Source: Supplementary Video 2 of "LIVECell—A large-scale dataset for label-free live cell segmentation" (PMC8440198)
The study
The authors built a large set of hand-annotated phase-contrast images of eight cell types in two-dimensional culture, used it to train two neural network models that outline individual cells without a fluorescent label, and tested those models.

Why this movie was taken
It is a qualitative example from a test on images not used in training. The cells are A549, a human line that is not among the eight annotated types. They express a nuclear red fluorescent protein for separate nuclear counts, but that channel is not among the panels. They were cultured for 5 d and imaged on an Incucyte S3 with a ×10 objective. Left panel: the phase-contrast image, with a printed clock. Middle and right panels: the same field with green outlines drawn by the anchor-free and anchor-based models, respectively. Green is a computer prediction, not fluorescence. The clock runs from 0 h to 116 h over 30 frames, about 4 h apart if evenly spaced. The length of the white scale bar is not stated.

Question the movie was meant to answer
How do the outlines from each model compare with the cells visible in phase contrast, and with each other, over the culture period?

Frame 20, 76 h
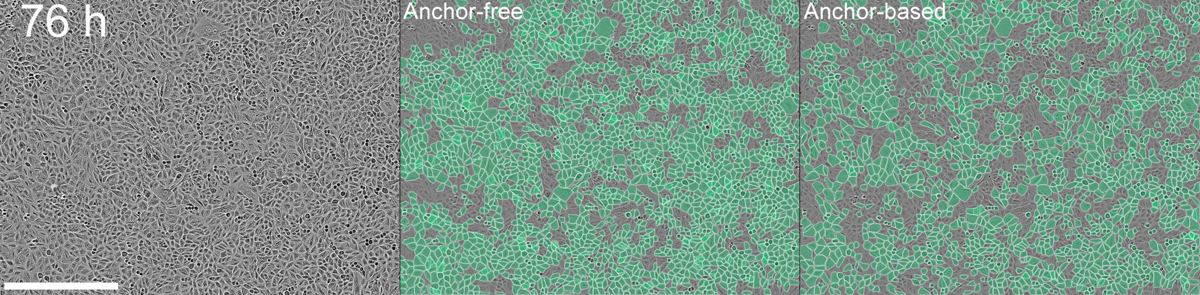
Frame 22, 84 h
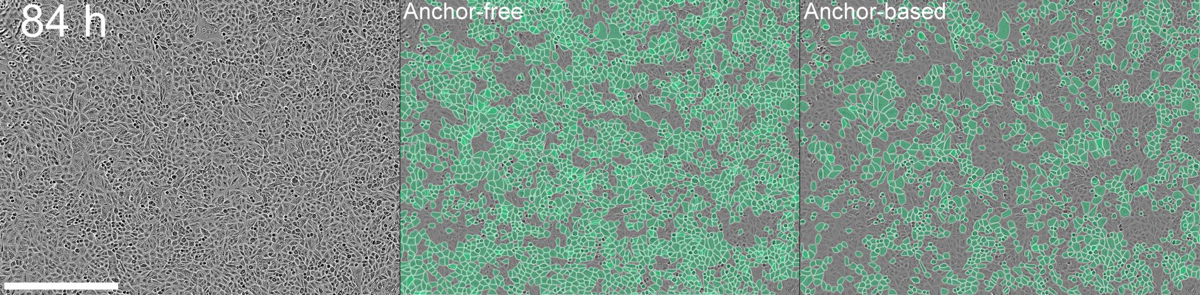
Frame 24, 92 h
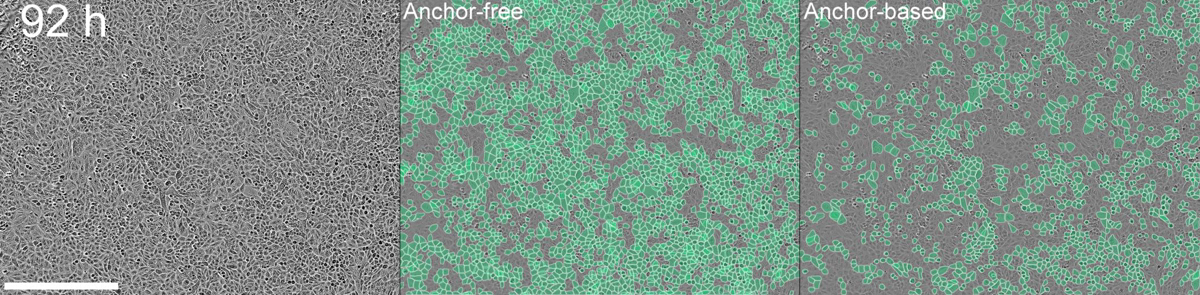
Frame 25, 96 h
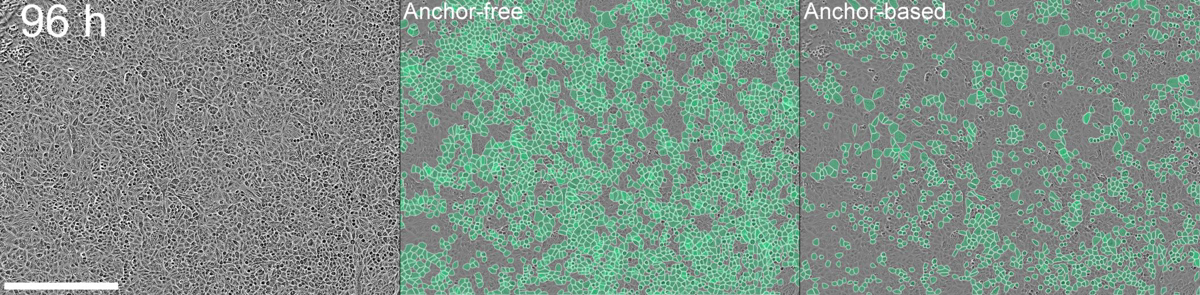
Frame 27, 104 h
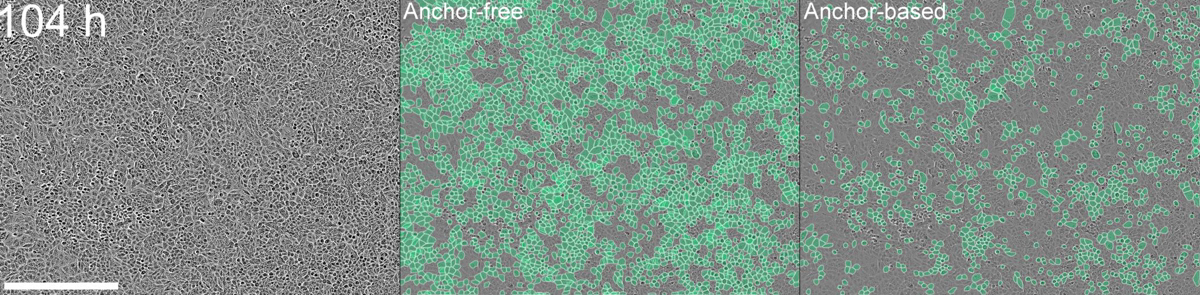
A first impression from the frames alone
A very broad cell persists for days without visible division while packed small cells narrow its exposed area. Seen: the cell keeps a smooth, flat surface and is recognisable to 112 h. A dark elongated body crosses its centre at 80 h, two separated round spots sit there at 84 h and later, and its exposed area narrows to a wedge. Its neighbours meanwhile become a fine mosaic. Inference: a polyploid, binucleate or senescent cell is possible. The 80 to 84 h change could even be a nuclear division without cytokinesis, but a passing neighbour or nucleoli would look similar. The narrowing could mean compression or neighbours riding over it.

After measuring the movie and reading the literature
A giant two-nucleus cell outlasts its crowding neighbours
One unusually large, flat lung-cancer cell, which the paper's own nuclear image shows with two dim nuclei at 36 hours, stays recognisable for almost four days without a visible split while its visible area falls by about half among packed neighbours.

What could not be tested comes first: the movie has no red channel, so nuclear number after 36 h, DNA content, senescence and whether neighbours lie over the cell are open. Everything below concerns one cell in one A549 field.

Most A549 cells here are small and multiply until they pack into a fine mosaic. One cell near the top centre does not. The first reader noticed it from 76 h, but it can be followed by eye at 4 h steps from about 20 h to 112 h. Its outline is 7.5 times the median at 36 h and about 24 times at 80 h, mostly because the other cells shrink. Drift is small and no frames repeat.

The narrowing is real. Hand-drawn exposed area falls from 426 px at 80 h to 204 px at 112 h, with a small reversal at 100 h, and a texture test shows the smooth patch breaking up from 92 h. Small-cell texture then spreads into its former territory, which mildly suggests overgrowth; two-dimensional phase contrast cannot separate that from compression or contraction.

A nuclear division at 80-84 h is unlikely. Round spots are visible at 68-76 h, before the dark body. More decisively, the A549 panel of Supplementary Fig. 8 is this field at 36 h: its phase image matches frame 10 cell for cell. The authors outline this cell as multinucleated, and the fluorescence shows two adjacent, very faint nuclei, 44 h before the suggested event. Against this reading, spots are further apart at 84 h than at 76 h, one lobed nucleus is possible at that resolution, and a further nuclear round between frames is not excluded. The 80 h body has the deepest minimum of 12 measured frames, though not the most dark pixels; a small cell or debris on top is likeliest, a thickening of the cell's own centre next.

So the observation is confirmed. Of the readings offered, binucleate is supported at 36 h; polyploid and senescent are untested; division at 80-84 h is unlikely. No visible division for about 90 h is inferred from sparse sampling. The A172 movie is another line and no repeat.

The paper reports 0.4% multinucleated cells in its A549 image and marks this one, without following it. Spontaneous, long-lived, slow or non-dividing giant cells are known in tumour lines, and drug-induced ones in A549. What is left as new is one cell's history: an ordinary example of a known kind. The original red channel would settle nuclear number over time.

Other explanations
1. Nuclear division without cytokinesis at 80-84 h. For: dark body at 80 h; spots further apart at 84 h than at 76 h. Against: two nuclei already at 36 h, spots at 68-76 h, no rounding of the large body at 80 h. About 8%. A further round (2 to 4 nuclei) between frames is not excluded.
2. The dark body is a spindle-shaped neighbour or debris lying over the cell (about 60%) or a brief thickening of the cell's own perinuclear zone (about 30%), which is elongated along the same axis at 48-64 h. For the former: deepest minimum of 12 measured frames, one frame only, thin.
3. Several low-contrast cells read as one. Against: one outline in most frames at 36-64 h, one perinuclear zone, only two adjacent nuclei. For: the models disagree in some frames - anchor-based overlaps or splits it at 24, 32 and 72 h, anchor-free misses it at 68 h. About 5%. Origin by fusion is not excluded.
4. Senescent cell: fits large, flat, undivided; no marker. Cannot tell.
5. Narrowing by overgrowth, lateral compression or own contraction. Small-cell texture enters the lower right of its former area at 92-100 h, mildly favouring overgrowth (about 55%); not settled.

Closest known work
PMC8440198 (opened) is nearest: the same cell marked multinucleated at one time point; left as new is only its fate over time.
PMC5923373 (passages opened): tumour-derived lines contain spontaneously arising giant, often multinucleate cells that cease or slow proliferation and stay viable. Same kind of cell; other lines and a therapy focus.
PMC6199859 (passages opened): staurosporine makes A549 flat, giant, polynucleate and non-dividing; a significant polynucleated fraction in treated but not untreated cultures. Same line and look; here no drug is described and one cell is followed.
PMC9101266 (passages opened): A549 polyploidy rises only after irradiation, spontaneous giant cells ascribed to p53-null H1299. Runs somewhat against spontaneous giant A549 cells being common; one rare cell does not contradict it.
PMC8435787, PMC9581214: search abstracts only.

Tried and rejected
Model outlines as area after 80 h: they fragment the cell. Automatic spot spacing: picks outline and neighbour texture. Fixed darkness window: contaminated by neighbours, replaced by polygon masks. Supplementary Fig. 7 as a late nuclear count: too coarse. An idea that nuclear counting misses this cell was dropped: the authors' mask overlap called it multinucleated, so its nuclei were probably detected.

